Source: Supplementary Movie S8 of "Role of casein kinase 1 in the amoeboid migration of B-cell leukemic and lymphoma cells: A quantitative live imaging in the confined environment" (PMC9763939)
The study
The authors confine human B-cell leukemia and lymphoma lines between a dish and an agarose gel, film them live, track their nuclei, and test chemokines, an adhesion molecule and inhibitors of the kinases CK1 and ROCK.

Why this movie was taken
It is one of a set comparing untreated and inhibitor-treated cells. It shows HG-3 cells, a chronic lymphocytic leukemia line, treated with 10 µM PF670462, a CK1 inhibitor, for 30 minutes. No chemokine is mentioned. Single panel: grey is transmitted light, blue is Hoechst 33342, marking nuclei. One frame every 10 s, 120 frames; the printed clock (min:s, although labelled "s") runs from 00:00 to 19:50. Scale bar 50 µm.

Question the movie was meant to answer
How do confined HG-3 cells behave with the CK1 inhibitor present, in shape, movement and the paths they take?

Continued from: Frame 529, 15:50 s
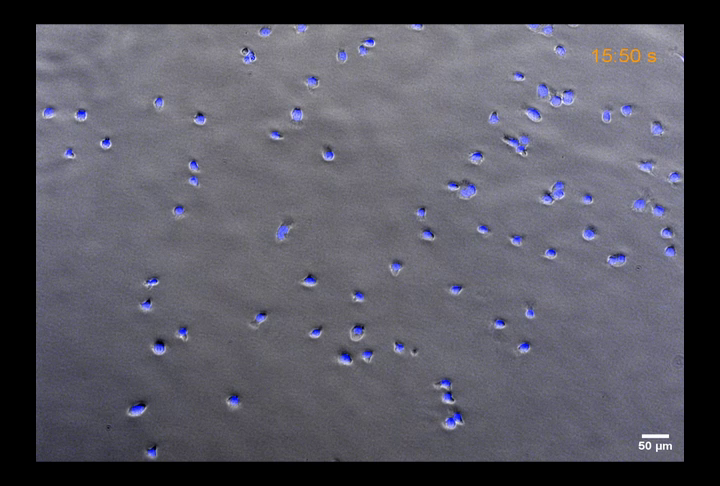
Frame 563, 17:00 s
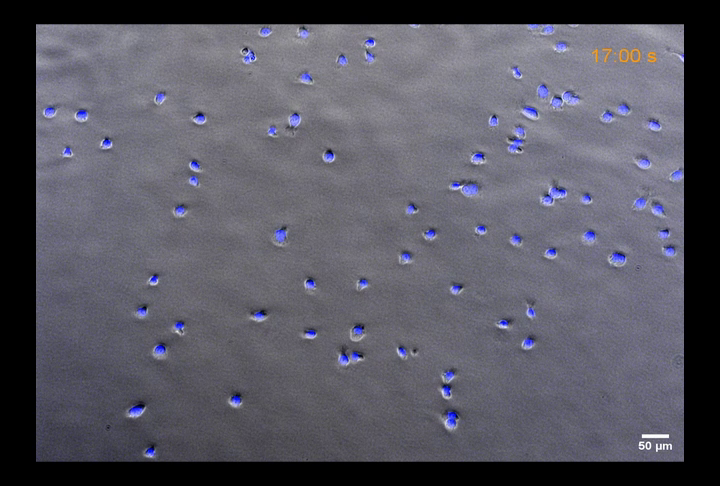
The CK1-inhibited HG-3 cells now show two neighbours crawling in the same direction after loosening contact. Near the bottom, the upper cell, stationary last time, moves about 17 µm up and away and the middle cell follows by roughly 11 µm, so their gap widens slightly instead of closing. The middle cell may be keeping its own front, or following its neighbour; chance cannot be excluded. The pair beneath keeps swivelling, its nuclei now stacked.

In the lower centre, two cells each travel about 25 µm with processes behind, while a third moves about 20 µm toward a nearly stationary neighbour, close to contact. On the right, the folded three-cell cluster opens into a column: one cell crawls nearly 20 µm to its head and now touches only the nearest partner, so it seems to be leaving. In a separate three-nucleus cluster below, two nuclei turn from stacked to side by side.

Shape change again uncouples from travel: a mid-right cell extends a process by 16:20 and withdraws it by 17:00, and a lower-right cell lengthens one throughout, both with little nuclear movement. Protrusion probably lacks sustained grip there. The apron-bearing cell remains stalled.

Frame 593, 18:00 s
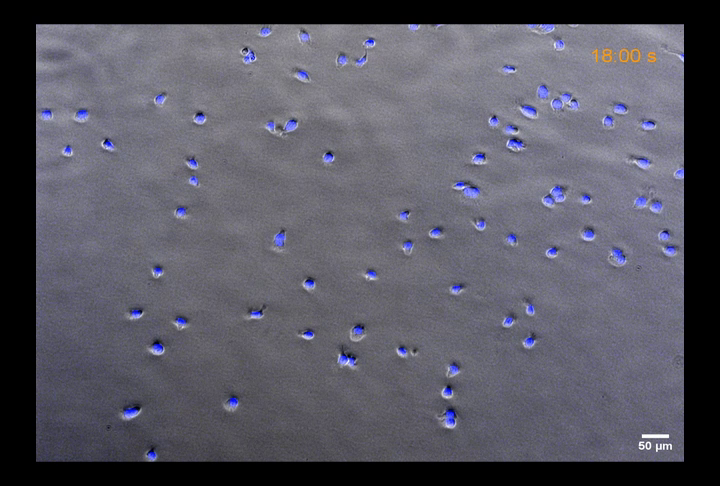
The CK1-inhibited HG-3 cells continue independent crawling, and near the bottom the two neighbours no longer share a course. The upper cell moves about 14 µm farther away with its process behind, while the middle cell barely moves, widening their nuclear gap from about 28 to 42 µm. This weakens the idea that the middle cell was following.

At upper centre, a cell shifts about 18 µm from one neighbour toward another. Its nucleus curves into a crescent while a process still points back to the former neighbour, probably because the rear remains attached as cortical tension bends the nucleus. On the right, the cell at the head of the column breaks clear of its two partners by about 17:50, after moving nearly 20 µm, and heads for another cell; the two left behind settle side by side.

In mid-field, two cells approach as each travels nearly 20 µm, and another advances about 20 µm with its process behind. The lower-centre approach ends in contact by about 17:30. The separate right-hand cluster's two turned nuclei stack again without parting. The apron-bearing cell neither advances nor visibly protrudes, so its broad shape may reflect firm attachment or poor health rather than active polarity.

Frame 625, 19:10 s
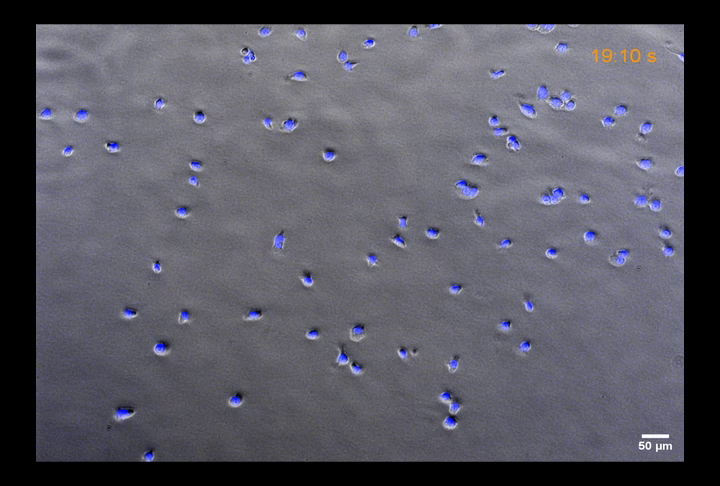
The CK1-inhibited HG-3 cells swap partners at three places. Near the bottom, the upper member of the stacked pair starts upward by about 18:30 and travels roughly 15 µm to touch the middle cell by about 19:00. Its nuclear distance from its old partner, which hardly moves, more than doubles to about 30 µm. Its own crawling, rather than a symmetrical recoil, probably broke the contact.

The upper-centre cell completes its transfer too: it moves about 25 µm and reaches its new neighbour by about 18:40. The long process toward its former neighbour lets go and shortens to a short tail that still points that way, and the nucleus becomes compact again. This fits the rear releasing and nuclear bending relaxing. On the right, the cell that broke from its two partners crawls about 20 µm farther and comes up against another cell.

The contact made by about 17:30 in the lower centre now loosens as one cell moves about 15 µm away; the other keeps a process on its far side with little nuclear travel, its role undecided. In mid-field, one cell covers about 27 µm with a tail, and two others keep approaching. The apron-bearing cell remains stalled.

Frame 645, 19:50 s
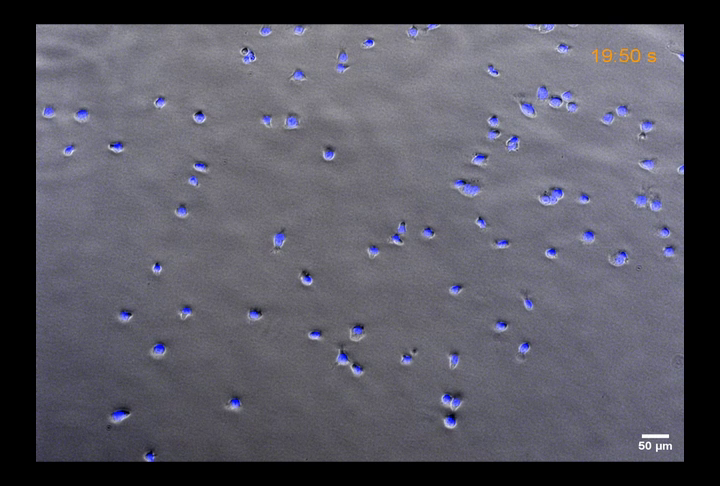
The CK1-inhibited HG-3 cells are still crawling and re-arranging contacts as the movie ends. Near the bottom, the cell that had just reached the middle cell does not stop on touching: it slides up alongside, so their nuclei turn from oblique to side by side while its former partner stays put, leaving a gap of about 35 µm.

In mid-field, one approach ends in contact as a cell travels about 15 µm, process behind, to a nearly stationary neighbour. Another cell closes on the group by about 17 µm. At upper centre, one partner swings about 14 µm beneath the other without parting.

The undecided lower-centre process persists with almost no nuclear travel, so it is not yet a productive front, and the apron-bearing cell remains stalled.

Across 20 minutes, CK1 inhibition has not abolished polarity, rear retraction or steering, but travel is uneven and often interrupted. Whether the drug reduces speed or persistence needs tracked, untreated controls.

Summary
Confined lymphoid cells typically crawl by pushing out a front while actomyosin squeezes the rear and helps move the nucleus, with friction or weak adhesion giving grip. With CK1 inhibited, a minority of HG-3 cells did this vigorously. By 00:50 some had pulled in their tails as their nuclei advanced, and in each interval 2-9 of about 80 nuclei covered 15 µm or more, while a typical nucleus moved about 5 µm per minute. Of 63 nuclei followed almost throughout, 27 ended within 20 µm of their start and 12 ended more than 80 µm away. Cells often met, slid along one another and parted. A mid-field pair met by 03:20 and was separating by 04:00; one member then held a rough heading to a new contact by 06:10. That pair slid, locked from about 08:00 to 10:40, then turned and parted by 12:00. A lower-centre cell circled its partner once between 07:50 and 11:50 before leaving. Near the bottom, a strained contact gave way between 14:00 and 14:50, and three cells had changed partners by about 19:10. Nuclei stretched and rounded up again. Other cells retracted processes without travelling, and the apron-bearing cell stayed put throughout. The population remained uneven, and its typical speed did not change visibly over 20 minutes.

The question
In shape, treated cells range from compact to tailed or broad, and individual cells switch between compact and elongated. In movement, some crawl while most shift little (compare 00:00, 09:40 and 19:50). In path, some hold a heading for minutes (04:30-06:30), others turn or return to a cell they had left (06:30), and courses diverge widely, as expected without a stated chemokine. The drug at this dose and time therefore does not abolish tails, rear retraction or steering.

The sister vehicle (DMSO) movie of the same line suggests a slowdown: its median nuclear displacement is about 7 µm per minute against about 5 here, and the difference persists among nuclei without close neighbours. This is one field per condition, the vehicle field is more than three times as crowded, and the contrast differs, so it is only suggestive. It agrees in direction with other work, where PF670462 blocked chemokine-driven CLL migration (PMC7730698). In the sister movie with the ROCK inhibitor Y27632, many cells trail long, unretracted tails. Cells here pull processes in within tens of seconds, so the drug does not reproduce ROCK loss. Target inhibition is not shown.

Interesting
First, contact has no single outcome: cells slide, circle, lock or part (06:10-12:00, 14:00-14:50). A full circle round a nearly still neighbour suggests a front that keeps pushing along a weakly adhesive surface. The behaviour is clear, its cause uncertain. Integrin or other adhesion blockade, with contact durations and turning compared against simulated random encounters and against vehicle, would test it.

Second, process retraction is often uncoupled from nuclear travel (05:20, 14:20, 15:20). Contractility may persist while front grip fails. I am confident of the uncoupling, less so of its cause. Imaging F-actin and myosin, with surface friction varied and ROCK inhibited as well, would test it.

Third, nuclear size explains little of who moves. Nuclei with larger area tend only weakly to move less, similarly here and with vehicle. A large lower-left cell drifts about 100 µm in one general direction from 04:30 to 19:50, with a displacement per minute above most others, whereas the apron-bearing cell, whose nucleus is of ordinary size, never moves. Stalling may instead reflect grip, polarity or viability. Confidence is moderate, because measured area also varies with focus and brightness. A viability dye plus tracked speed against DNA content and gap height, with and without drug, would test it.

